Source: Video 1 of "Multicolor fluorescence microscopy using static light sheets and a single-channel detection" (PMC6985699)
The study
The authors build a low-cost light-sheet microscope in which three lasers (445, 488 and 561 nm) are pulsed one after another in step with a single camera, and test it on living hyphae of the filamentous fungus Neurospora crassa.

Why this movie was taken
It is the live-cell demonstration of the microscope. Strains expressing beta-tubulin-GFP (BML-GFP) and histone H1-RFP were grown together so that their mycelia fused, and the cell wall was stained with solophenyl flavine 7GFE. Panels, left to right: cell wall (cyan), microtubules (green), nuclei (red), merge. Images are of a single plane, taken with a 50x, 0.55 NA objective. The three colours are taken in sequence, about 110 ms apart, giving about 3 three-colour sets per second. The printed clock (min:sec) runs from 00:00 to 01:16. Scale bar 15 µm.

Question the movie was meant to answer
Can this setup follow the cell wall, microtubules and nuclei together in a living hypha, and how does each behave over time?

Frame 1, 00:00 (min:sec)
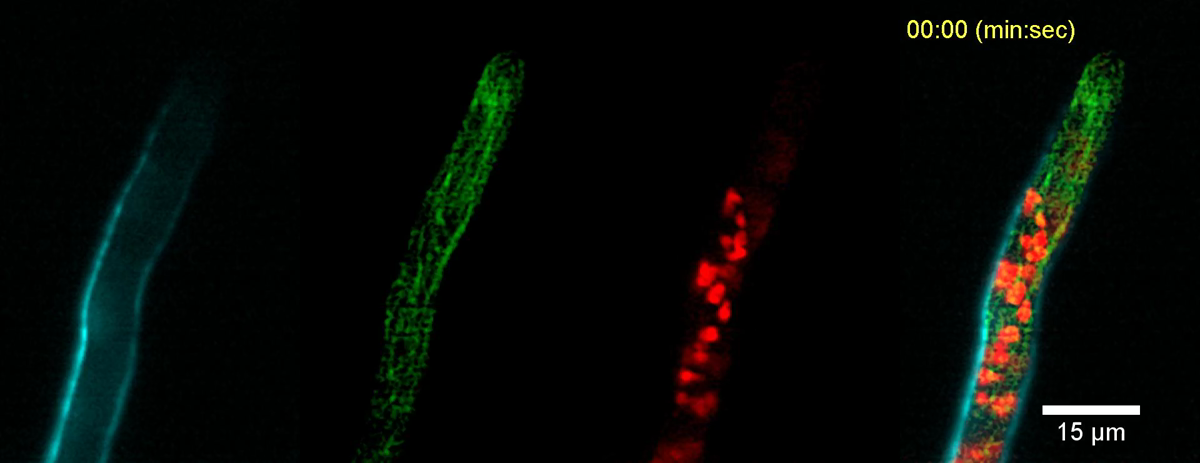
This is the growing end of a *Neurospora crassa* hypha, a tube of shared cytoplasm holding many nuclei. Because the two strains fused, BML-GFP and H1-RFP now share one cytoplasm, so microtubules and chromatin can be followed in the same cell. In growing hyphae, secretory vesicles carry membrane and wall-building enzymes to the apex, turgor stretches the new wall, and the wall stiffens behind it. Microtubules serve as tracks for motors and help position nuclei, which are also carried forward with the cytoplasm. The movie asks whether wall, microtubules and nuclei can be followed together as this happens; one still cannot show growth.

The hypha is already polarized. Microtubules run mostly lengthwise and reach into the apical dome, where BML-GFP is dense. Compact nuclei, roughly 2–3 µm across, crowd the subapex singly and in clusters, but the leading 20–25 µm has no sharply defined nuclei, consistent with the nuclear exclusion zone known in this species. The weak H1-RFP haze there could be out-of-plane nuclei or unimported protein. The stained wall lines the flanks and fades toward the tip, probably because the apical wall is young and thin, though uneven illumination or a tip tilted out of the plane could contribute.

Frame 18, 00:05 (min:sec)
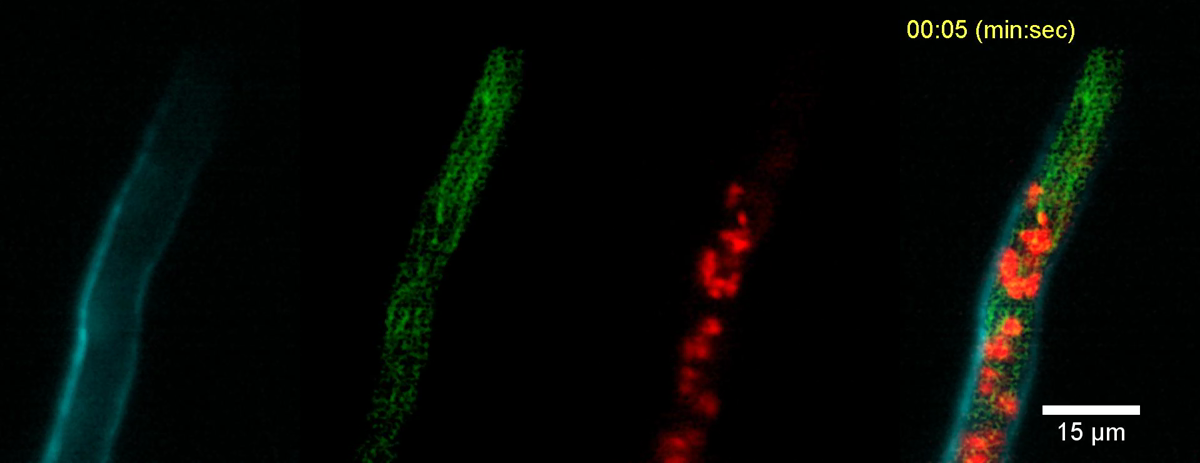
The nuclei are moving toward the tip, but not all at the same speed. Most, including the leading one, advance by about 1 µm against the nearly stationary lateral wall. Meanwhile the last nucleus of the cluster at the bend travels some 3–4 µm, closing up against its neighbours until they form a curved, tightly packed group and leaving a wider nucleus-free gap behind. The shared forward drift, about 0.2 µm/s, fits the bulk cytoplasmic flow reported to carry nuclei at 8–9 µm/min near growing *Neurospora* tips (PMC8509652). The faster nucleus suggests an added local influence, perhaps motor-driven pulling along microtubules or uneven flow around crowded nuclei; these frames cannot separate the two. The cluster's new shape reflects packing rather than nuclear fusion or division, as far as one plane can show.

The microtubule array stays mainly lengthwise while individual strands change. Their later dimness could be bleaching or defocus, so it is not evidence of depolymerization. The BML-GFP-filled apex ends about 1.3–1.6 µm farther forward than at the start, much like the nuclear drift. This is a first hint of tip extension, though the fading signal makes the rate uncertain.

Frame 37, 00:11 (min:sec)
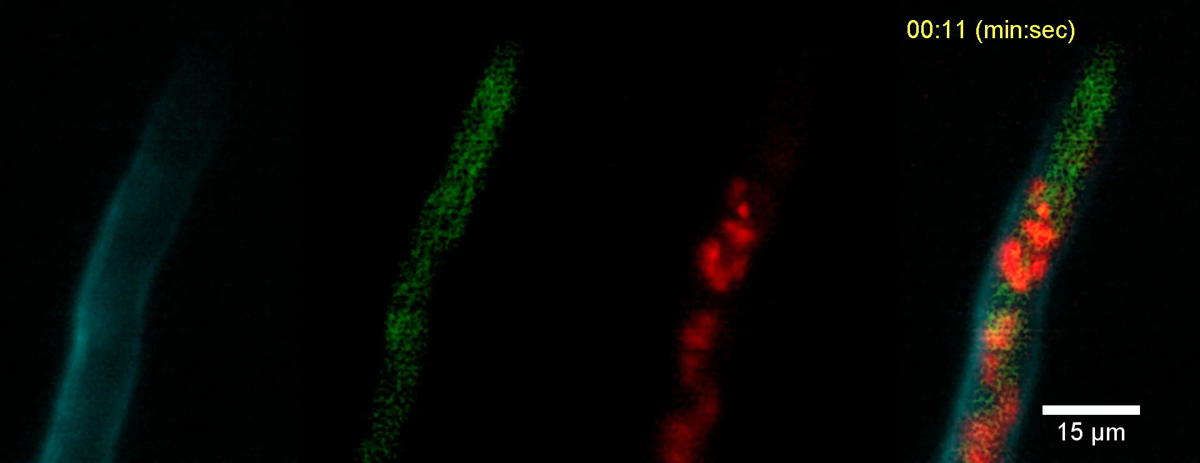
The nuclei keep drifting toward the tip at about the same pace as before, now more nearly in step. The leading nuclei advance about 0.5–1 µm in six seconds, while the bend cluster and the nuclei behind it advance about 1–1.7 µm. The nucleus that raced up to join the cluster no longer outpaces its neighbours, and the nucleus-free gap behind them persists. Its earlier run was therefore brief, superimposed on the shared drift. A short motor-driven pull or a local surge in flow could explain this, with crowding perhaps stopping it, but neither is shown. The steady common movement, roughly 0.2 µm/s, still fits carriage by the cytoplasm.

The lateral wall, the microtubules and especially the rear nuclei blur together, so the hypha has probably shifted relative to the imaged plane. The apparent merging of nuclei, their greater overlap with BML-GFP, and the loss of distinct microtubule strands are thus not evidence of fusion, new attachment or depolymerization. Tubulin signal still fills the apex, but any tip extension is too small to separate from this blur.

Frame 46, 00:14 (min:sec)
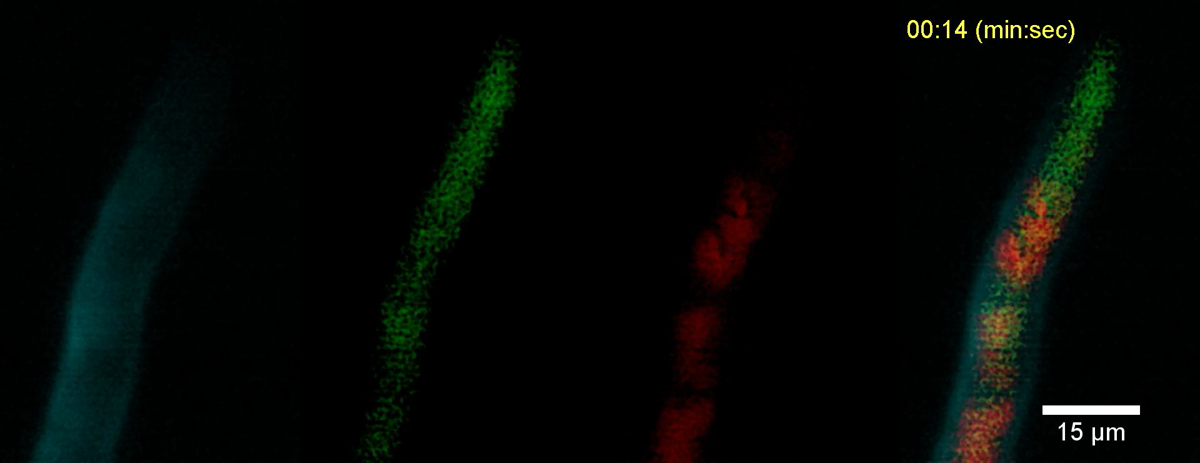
The nuclear drift weakens, unevenly. Over about three seconds the leading nuclei hardly move, while the crowded group at the bend and the nuclei just behind it still edge forward by roughly 0.5 µm, keeping their order and the nucleus-free gap behind the bend. Carriage by cytoplasm could do this if bulk flow is unsteady or locally hindered by crowding, but the interval is too short to tell a pause at the front from very slow drift.

The wall stain and H1-RFP fade and blur together late in the interval, while BML-GFP loses fine detail, which points to defocus rather than chromatin dispersal or microtubule loss. Dark gaps between some nuclei are partly visible again at the end, so they had not fused. BML-GFP still fills the apex and ends at nearly the same place, so the microtubule-rich, nucleus-poor tip is maintained without measurable extension.

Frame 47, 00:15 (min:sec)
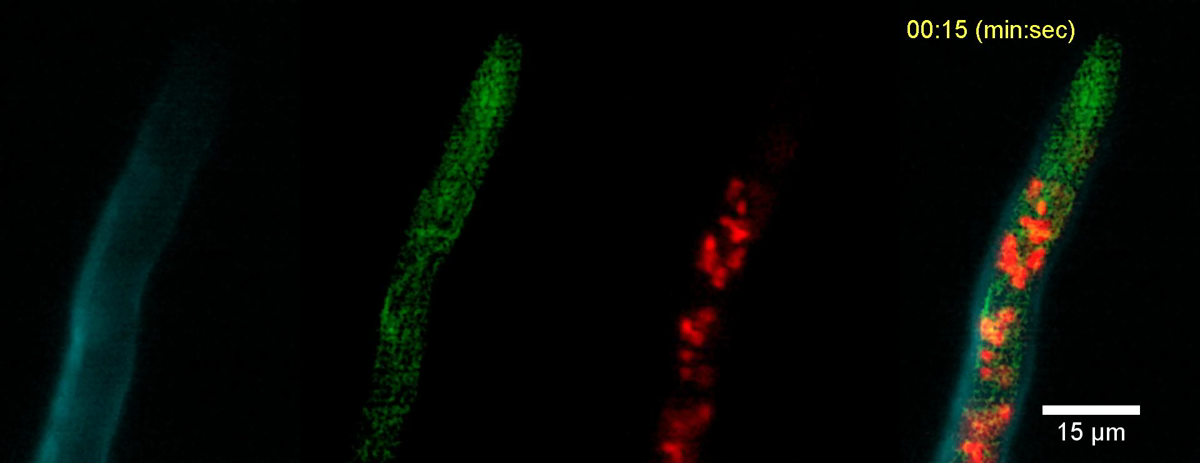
The nuclei have stayed individual and in place: within about a second, the blurred H1-RFP mass resolves back into compact bodies in the same order, with no clear forward movement. Chromatin could hardly condense across the whole hypha this fast, and BML-GFP sharpens too, so the hypha has come back into focus. This supports the earlier reading that the nuclei had neither fused nor dispersed. Some bodies are only about 1.5 µm across while others are elongated to roughly 5 µm, probably a mix of partly sectioned, touching and stretched nuclei. Paler nuclei beside sharp ones likely lie at other depths.

The gap behind the bend cluster lacks nuclei but not cytoskeleton. A BML-GFP strand now runs lengthwise along one flank, reaching the group behind, so microtubules persisted through the blur and could serve as tracks there, though no nucleus is seen using them. Tubulin still fills the nucleus-poor apex, and any tip extension remains too small to separate from refocusing.

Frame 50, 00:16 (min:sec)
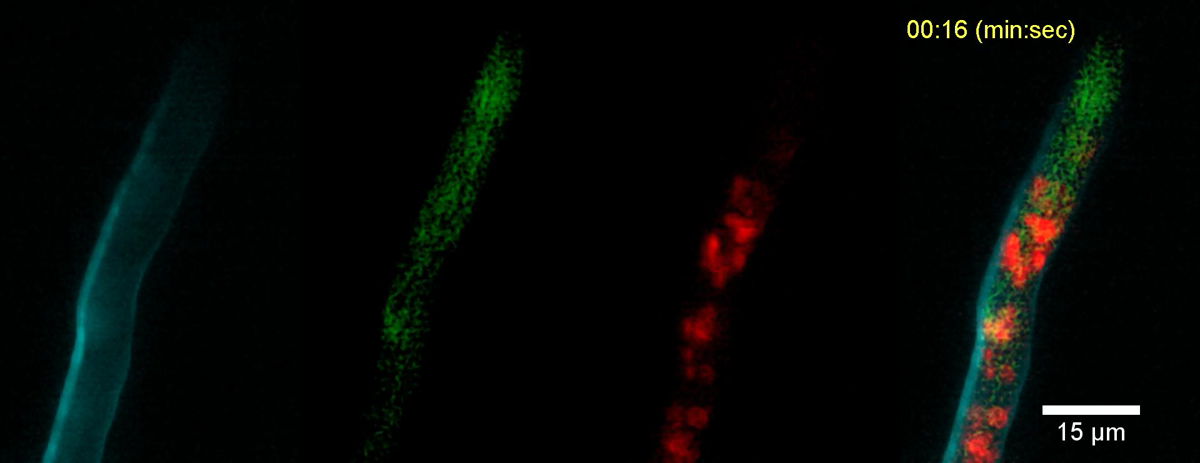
The nuclei keep their order for another second, creeping forward by no more than a few tenths of a micrometre. That is no more than the slow shared drift would give in this time, so one second cannot show whether the drift has paused. The bend cluster, the gap behind it and the groups further back remain distinct.

What changes is mainly the depth sampled. The lateral wall tightens to thin lines about 8–9 µm apart, as expected if the plane now cuts nearer the middle of the tube. The rearmost H1-RFP band resolves into rounded nuclei about 3 µm across, lying side by side, while small bright bodies ahead of the bend fade among paler, rounder ones. This supports neighbouring nuclei stacked at different depths, not chromatin reorganizing.

The BML-GFP strand along the flank of the gap also fades. It may lie near the cortex, outside the new plane, though bleaching or real microtubule turnover could contribute. Tubulin still fills the nucleus-poor apex, without measurable extension.

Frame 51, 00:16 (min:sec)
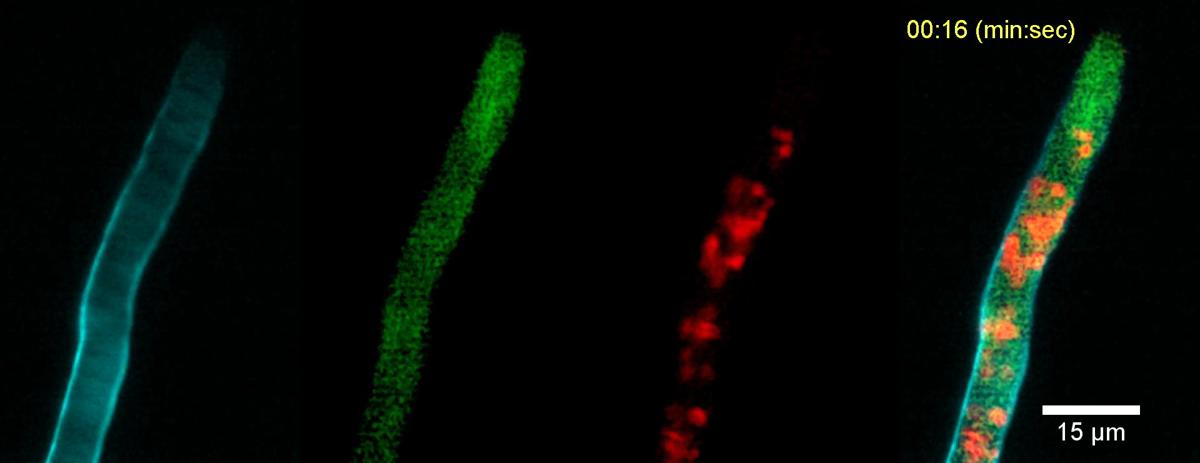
The two foremost nuclei come into view about 16–19 µm behind the tip, each roughly 2 µm across, exactly where a faint H1-RFP haze lay less than a second earlier. They were therefore already there at another depth and did not travel in. This corrects my first note: at least part of that haze was out-of-plane nuclei, so 20–25 µm probably overestimated the nucleus-free apex. In other work, the nearest nuclei lie about 12 µm behind the tip in this species (PMC5133687). The other nuclear groups keep their places over this fraction of a second, too short to judge the drift.

Both lateral walls are now sharp, consistent with a plane nearer mid-hypha, yet the stain still fades at the apex. This favours a thinner or less stainable young wall, although uneven lighting remains possible. BML-GFP fills the cytoplasm, including the gap behind the bend, and remains densest at the apex. The even signal probably combines unpolymerized tubulin with unresolved microtubules. Such a rapid, hypha-wide change points to refocusing rather than microtubule assembly, and the slightly farther reach of the apex is better read the same way than as growth.

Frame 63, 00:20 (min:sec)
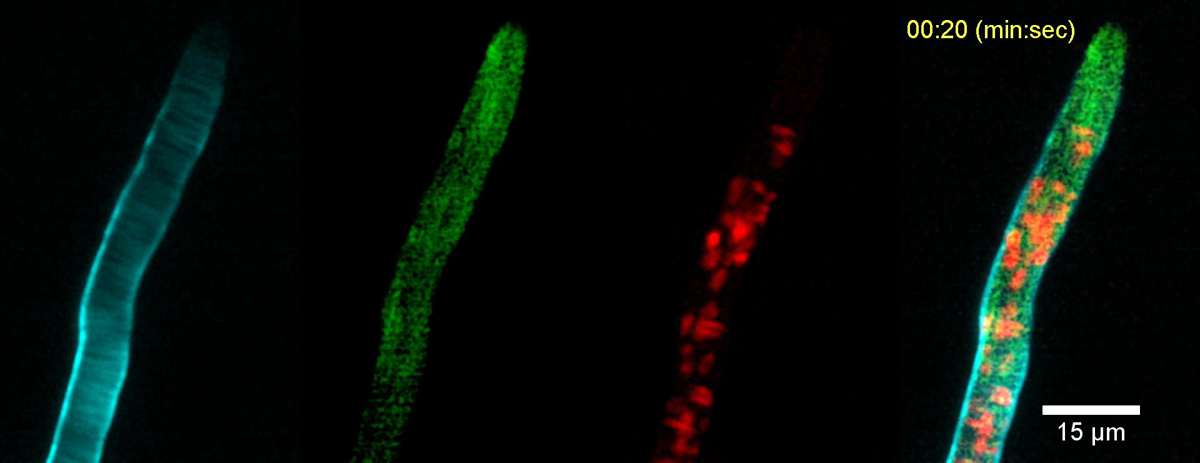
One nucleus near the rear runs about 3 µm toward the tip, far outpacing the shared drift. It barely moves until about 00:18, then covers most of that distance in roughly two seconds, narrowing the gap behind the next group, and H1-RFP bodies behind it also move up. Meanwhile the nuclei farther forward, including the foremost pair, creep only about 0.4–0.6 µm in four seconds. Bulk flow carrying all nuclei alike could explain the creep, near 0.1 µm/s, but not the run. As with the earlier run, a motor-driven pull or locally uneven flow is possible. Lengthwise BML-GFP strands are resolved again, so tracks are present, but no attachment is visible.

The large forward group separates into compact, often elongated nuclei. The one now distinct at its rear was already faintly visible, so it probably came into focus.

The BML-GFP-filled apex reaches about 1–1.5 µm farther. Roughly half of this comes with the focus change, but the rest accumulates steadily after 00:17 with both walls sharp, so the tip is probably extending.

Fine cross-bands in the wall stain are not septa: they appear along the tube within a second. They may be wall texture or light-sheet striping.

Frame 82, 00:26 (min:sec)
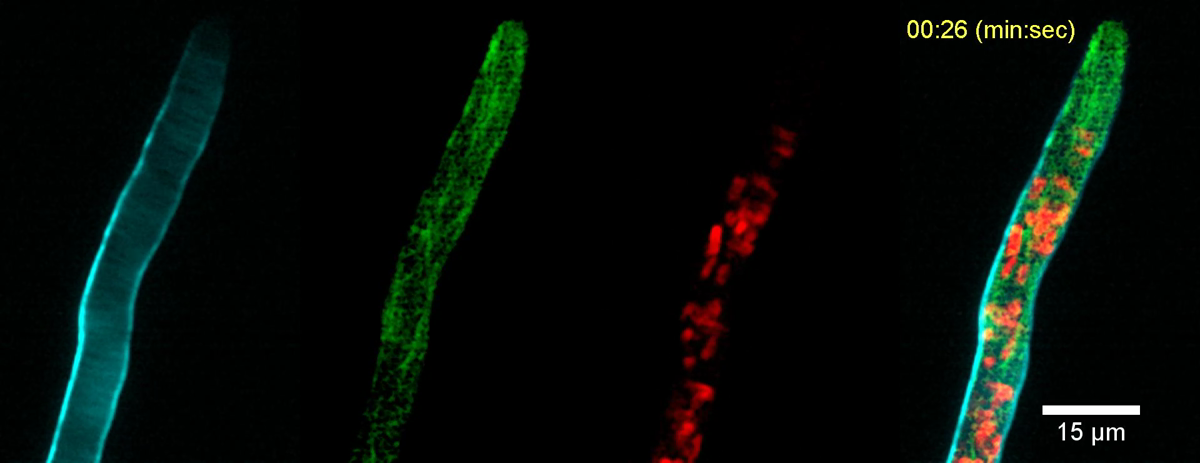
The nuclei keep their order and keep drifting tipward while individual ones change shape, and the rear runner has stopped. The foremost pair barely moves, but the large forward group creeps about 0.2–0.9 µm and several nuclei behind it edge about 1–2 µm in six seconds. At the bend, the nuclear column along the flank gradually lengthens from about 5 to 8 µm and resolves into two slender bodies lying end to end. Two overlapping nuclei being drawn apart would fit, as would a deeper one coming into view. Nothing shows chromosome segregation, and six seconds is short for a nuclear division.

Lengthwise BML-GFP strands sharpen in the apex and between nuclei, offering possible tracks, though better focus explains much of this. The apex advances by about 0.9 µm while the lateral walls stay sharp and fixed, so the earlier hint of extension is holding up. This is close to the pace of the nuclear drift, as expected if cytoplasm flows forward to fill the lengthening tube. The wall's cross-bands largely fade, favouring striping over wall texture.

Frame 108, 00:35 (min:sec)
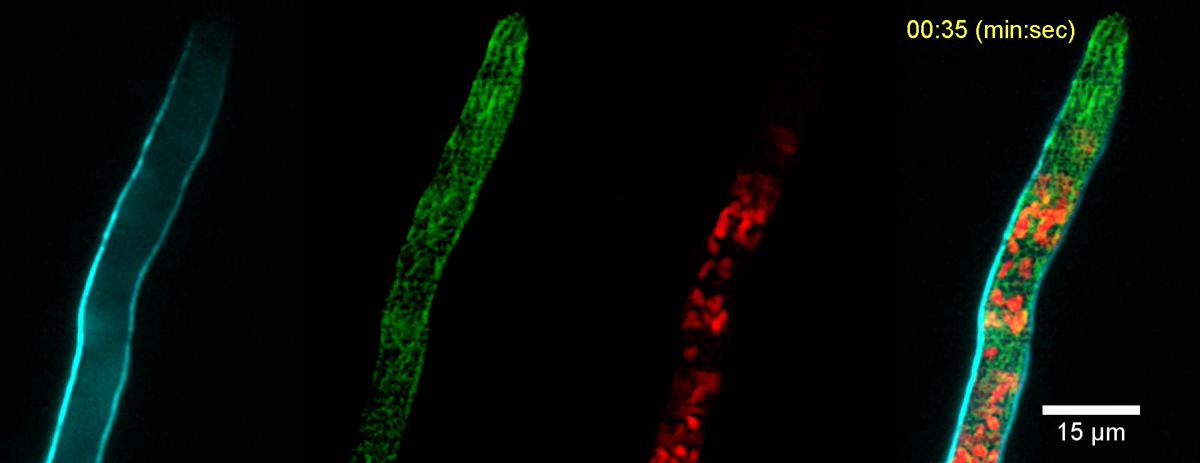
The tip keeps extending. The BML-GFP-filled apex advances in small, steady steps, about 0.7–0.9 µm in nine seconds (roughly 5–6 µm/min), while the lateral walls stay put, as expected when new wall is added only at the apex. Changing focus could still bias this estimate.

Most nuclei share a tipward creep of about 1–2 µm over the same time, 0.1–0.2 µm/s, which fits bulk flow following the tip. Individual motion is superimposed on it. The large elongated nucleus on the flank at the bend creeps at first, then after about 00:32 moves some 2 µm forward and meets the rear of the large forward group, while the slender nucleus behind it hardly moves. Their separation supports reading the earlier column as two nuclei. A small H1-RFP body trails the runner; it could be a stretched tail or another nucleus coming into focus. A pull along microtubules fits, but so does locally uneven flow.

The foremost pair fades in place, probably leaving the focal plane, as BML-GFP strands sharpen into the apical dome, showing tracks that reach the growing end.

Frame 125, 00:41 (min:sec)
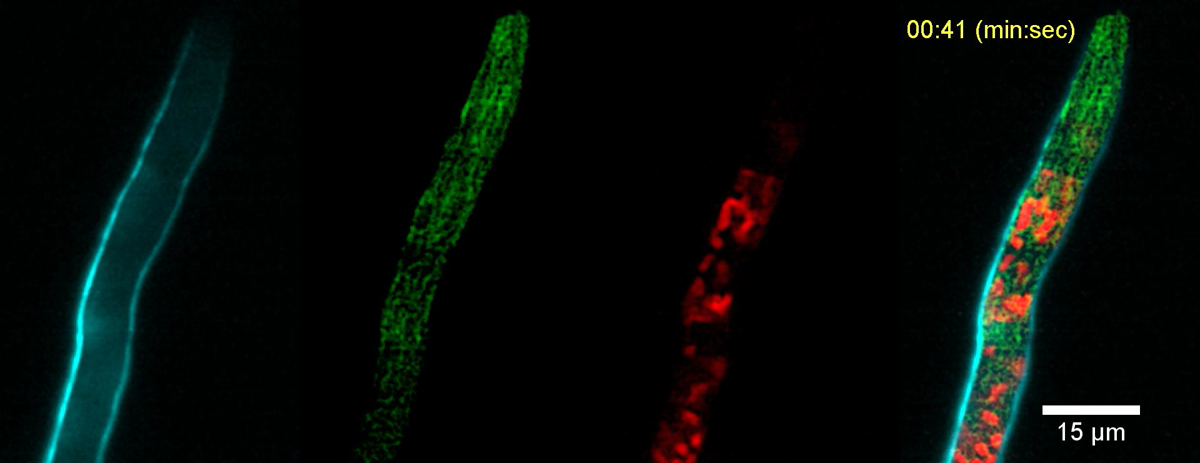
The nuclei at the bend are packing more tightly as they advance at different speeds, mostly in small, steady steps. The rear of this group moves about 1.5–2 µm forward, so its two separate bodies become one compact mass. The slender nucleus on the flank also creeps, by about 1 µm, close to the 0.5–0.8 µm advance of the large group ahead. The single nucleus just behind barely moves, so the gap between them widens. A shared drift near 0.1 µm/s can account for the common part of this movement, but not for the contrast, which needs pulling along microtubules or uneven flow. One plane still cannot distinguish fusion from overlap, and overlap is more likely.

The BML-GFP strands remain lengthwise in the apex, so possible tracks persist, while the dimmer tubulin farther back could reflect focus or bleaching. The foremost pair keeps fading in place.

The apex gains about another 0.5 µm in these six seconds, so since refocusing at 00:17 it has advanced about 2.5 µm at a nearly constant 6 µm/min. That is below the 9 µm/min reported for growing hyphae of this species (PMC3741187). Its end now looks broader and lies near the field's edge, which limits detection of further extension.

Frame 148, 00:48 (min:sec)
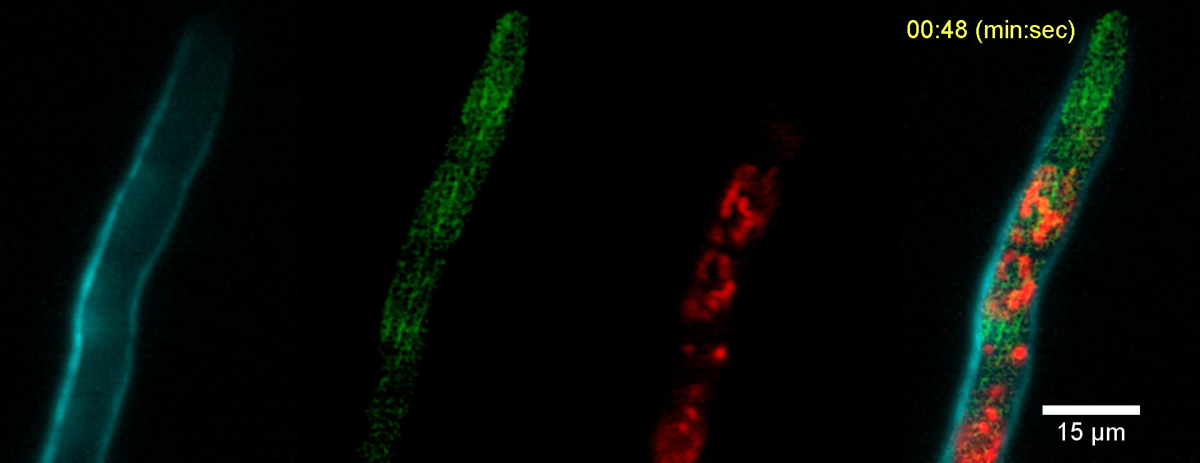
Most nuclei still creep tipward, by about 0.3–1 µm in these seven seconds, and a few move faster on their own, so local transport is added to a weakening shared drift. At the bend, the bright nuclear body along one flank holds nearly still until about 00:45, then within two seconds moves about 1.5 µm tipward and stretches lengthwise to meet the nucleus ahead. The small nucleus just behind the gap, on the opposite flank, barely moves. A pull along microtubules could both draw and stretch a nucleus, as could squeezing through uneven flow; no attachment is visible.

Across from that small nucleus, a compact nucleus about 2.5 µm wide appears between 00:46 and 00:47, 1–2 µm ahead of a faint H1-RFP patch that had been fading and slowly moving up. It then nearly stays put. It probably entered the plane from another depth, perhaps with a short forward run, rather than arising by division.

The wall and rear nuclei blur together late on, so BML-GFP's loss of clear strands probably reflects defocus. The apex shows no measurable advance.

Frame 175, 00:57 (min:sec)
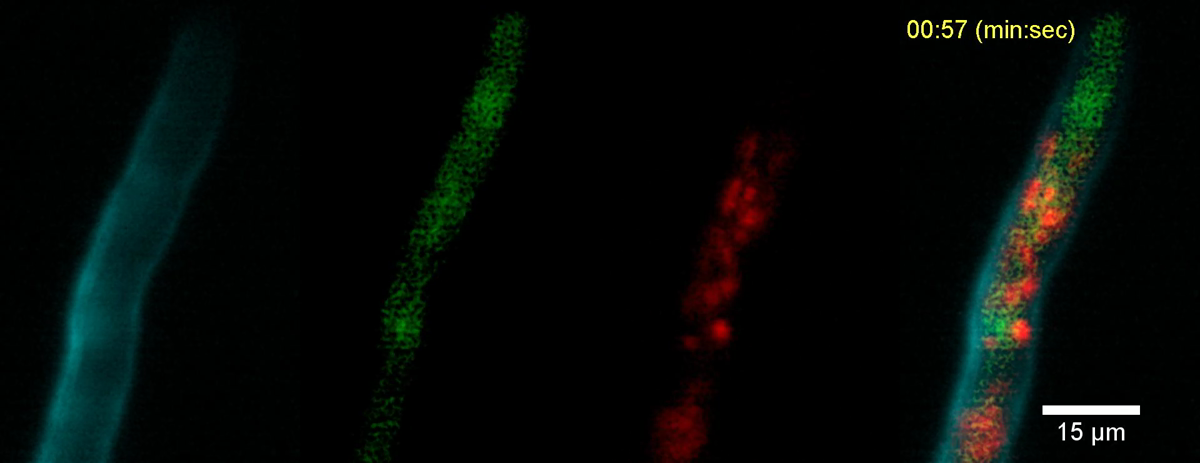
The compact nucleus that appeared behind the gap has begun travelling, which makes a forward run more plausible as part of its arrival. It advances about 3.5 µm tipward, covering some 2 µm by 00:51, stalls briefly, then continues more slowly. It looks lengthened around 00:51 and rounder afterward, as a nucleus pulled along a track or squeezed by flow might. The small nucleus across from it moves only about 1 µm and is overtaken, so forces acting only a few micrometres apart still differ. BML-GFP stays dense in the gap ahead, but no attachment is visible.

Farther forward, the bend group stretches into a chain, closing its gap to the large group by about 00:53. At the front of the large group, a thin H1-RFP body along one flank moves out by some 5 µm, smoothly at about 0.5 µm/s from roughly 00:50, while another slender body leads on the opposite flank. Their gradual, lengthened advance into the nucleus-poor zone fits nuclei being drawn forward better than nuclei merely entering the plane, while the group behind creeps only about 1 µm.

The wall blurs and the BML-GFP-filled area narrows, which probably reflects a shifted plane and perhaps bleaching, not microtubule loss. The apex shows no measurable advance.

